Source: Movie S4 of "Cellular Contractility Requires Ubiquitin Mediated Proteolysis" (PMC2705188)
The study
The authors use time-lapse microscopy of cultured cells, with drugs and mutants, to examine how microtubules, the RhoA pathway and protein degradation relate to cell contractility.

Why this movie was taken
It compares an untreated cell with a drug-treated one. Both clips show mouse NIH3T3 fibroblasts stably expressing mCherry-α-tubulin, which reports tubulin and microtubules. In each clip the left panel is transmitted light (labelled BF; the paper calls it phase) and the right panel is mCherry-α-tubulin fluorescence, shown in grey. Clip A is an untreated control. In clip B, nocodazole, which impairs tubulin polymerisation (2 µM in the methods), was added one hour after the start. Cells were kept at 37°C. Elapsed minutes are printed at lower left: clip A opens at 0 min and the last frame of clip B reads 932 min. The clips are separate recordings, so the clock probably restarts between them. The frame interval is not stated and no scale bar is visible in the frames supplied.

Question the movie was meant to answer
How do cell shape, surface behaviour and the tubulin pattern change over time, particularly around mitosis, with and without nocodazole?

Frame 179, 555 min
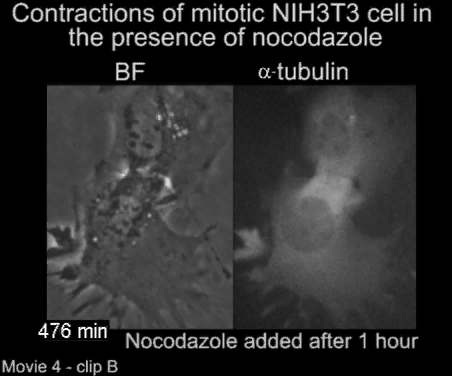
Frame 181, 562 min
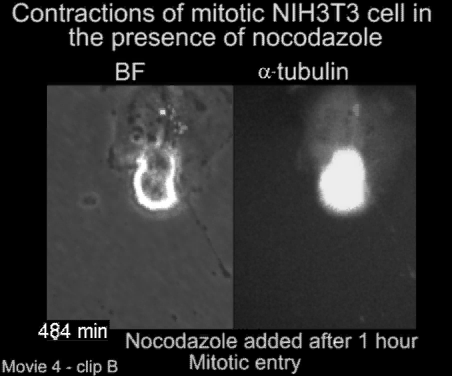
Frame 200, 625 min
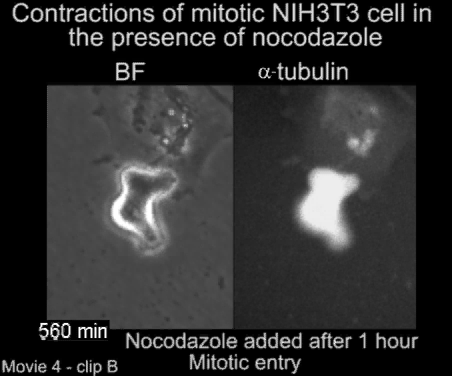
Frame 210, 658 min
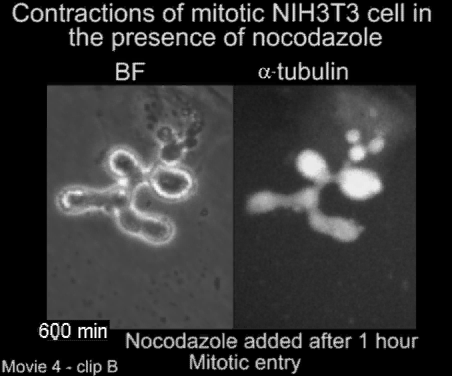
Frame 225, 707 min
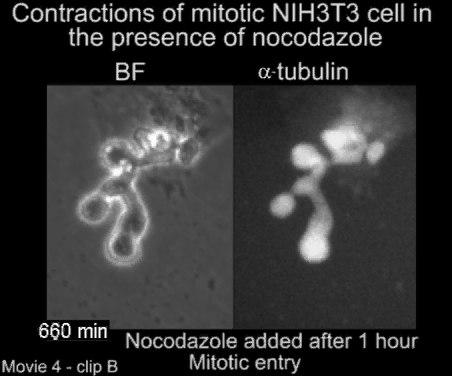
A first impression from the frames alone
A quiet rounded phase of nearly an hour, then symmetry breaking that starts as one local dent. The cell is near-spherical by about 508 min and stays compact to about 528 min. One flank then flattens and dents by 540 min, and the body is waisted by 560 min. Microtubules had been disrupted for about seven hours, so drug action is not the rate-limiting step. Mitotic arrest alone is a weak explanation, because the study's Movie S5 shows an arrested cell contracting soon after nocodazole. Slow RhoA accumulation, loss of the last attachments, cyclin B decline, or an instability that needs a threshold tension are all possible.

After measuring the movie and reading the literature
Drug-arrested dividing cell waits before starting to contract
A fibroblast entering division without microtubules rounds up and stays smooth for about 50-60 minutes before one side caves in, although the authors say it contracted immediately; in 5 of 6 cells that could be timed in their movies there was a wait of at least about 50 minutes, and in one there was almost none.

When a cell divides it rounds up by tightening the actomyosin cortex under its membrane. Without microtubules that cortex becomes unstable and throws out lobes for hours. Does the instability start as soon as the cell rounds? The tests that would explain an answer (RhoA, myosin or tension imaging, and many timed cells of one line) are absent, so only timing is judged here.

This NIH3T3 cell rounds between 476 and 484 min, about seven hours after nocodazole. Solidity, which drops when the outline becomes concave, stays at 0.97-0.98 until 544 min, then falls to 0.84 by 560 and 0.68 by 572. Four thresholds agree. One flank flattens at 532-536 and dents at 540-544; the opposite side follows at 556-564. The lag is 48 to 64 min depending on the criterion. The cell is not inert meanwhile: it is freeing itself from its neighbour until about 510 and rounding until about 544, and a faint asymmetry may begin near 520. Images are clipped and frames are 4 min apart.

The source paper says this cell contracted 'immediately' and at 'multiple random locations'. Its Fig 2B jumps from the round cell at 7 h to the lobed cell at 9 h. The movie corrects that legend.

Including this cell, 5 of 6 timed cells wait at least about 48 min: the S6 neighbour about 110-120 min, S8C about 150 min, S9B at least 60 and S9C about 160 min (neither start seen). Against this, S8B starts within about 16 min, S8C and S9C show reversible elongation during their wait, and the S6 neighbour may carry a trace of dominant-negative RhoA. So a fixed or obligatory wait is ruled out for the pooled lines. The one-sided start was measured in one cell; S6 waists and S8B goes three-lobed.

A cell held over 20 h in mitosis by stable cyclin B1 loses its spindle and extrudes a lobe within about 12 min of nocodazole. This suggests that a long-mitotic cortex is already competent and argues against cyclin B decline, but it is one cell with a flank already flattened. Detachment may contribute, yet S8C and S9B look free for an hour or more. Random onset, slow RhoA or myosin build-up, inhibitor degradation and Aurora B restraint (PMC12750452) are not separated.

Conclusion: the lag is real in this cell and contradicts its legend. Drug action is not limiting; a threshold is conjecture. No report of the delay was found in a limited search. Modest interest.

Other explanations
1) Random waiting time with no maturation (0.25): fits lags of about 10-160 min; cannot be told apart with 6 cells. 2) Release of the last attachments sets onset (0.2): here the neck goes at about 508-512 and rounding ends by about 544, so onset follows release by 20-30 min. Against as sole cause: S8C looks round and free for about 80 min before pinching and S9B is round and isolated for at least 60 min; S9C stays attached. 3) Cyclin B decline (<0.05): non-degradable cyclin B1 cells contract in nocodazole (paper Table 1, 92% of 135). 4) Slow drug action: rejected, microtubules were gone hours before. 5) Early activity hidden by 4 min sampling, clipping and projection along z (about 0.1 as a full account): not excluded; see fringe. 6) Aurora B restraint of myosin early in arrest (PMC12750452): a possible molecular form of the best explanation, untested here.

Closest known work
Nearest opened: PMC2705188 (source): same cells and contractions, but reports immediate onset; new here is only the measured delay and local start. PMC12750452 (opened, passages only): vinblastine plus Aurora B inhibitor makes prometaphase cells deform continuously; same kind of cortical instability after microtubule loss, differs in needing Aurora B inhibition, and no rounding-to-onset delay appeared in the passages read. PMC3763371 (opened by keyword, no match for nocodazole or oscillation; abstract read): Ect2 leaves the nucleus in prophase and activates RhoA for rounding; a RhoA source at entry, not a later instability. PMC4275901 (not opened, abstract): suspended 3T3 fibroblasts, myosin II deforms the cell from round; no mitosis timing. PMC8982894 (not opened, abstract): periodic cortical contractions awaken over embryonic cleavages; different system.

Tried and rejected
A low tubulin threshold (110) merged the cell with its neighbour at 516-532 and gave a false dip in solidity; replaced by higher thresholds plus opening. Automatic masks of S6 (632-680 min, touching a bright cell) and S8C (broken phase ring) are unreliable, so those lags come mainly from viewing. First fringe measurement crashed; the rerun is noisy. In Fig 5 the S6 neighbour shows a faint dnRhoA-channel signal at 13.5 h, so leakage or low dnRhoA expression could have lengthened its lag. S9E entry was ambiguous between touching cells and dropped. Ten keyword searches of open papers only, so a published delay may have been missed.

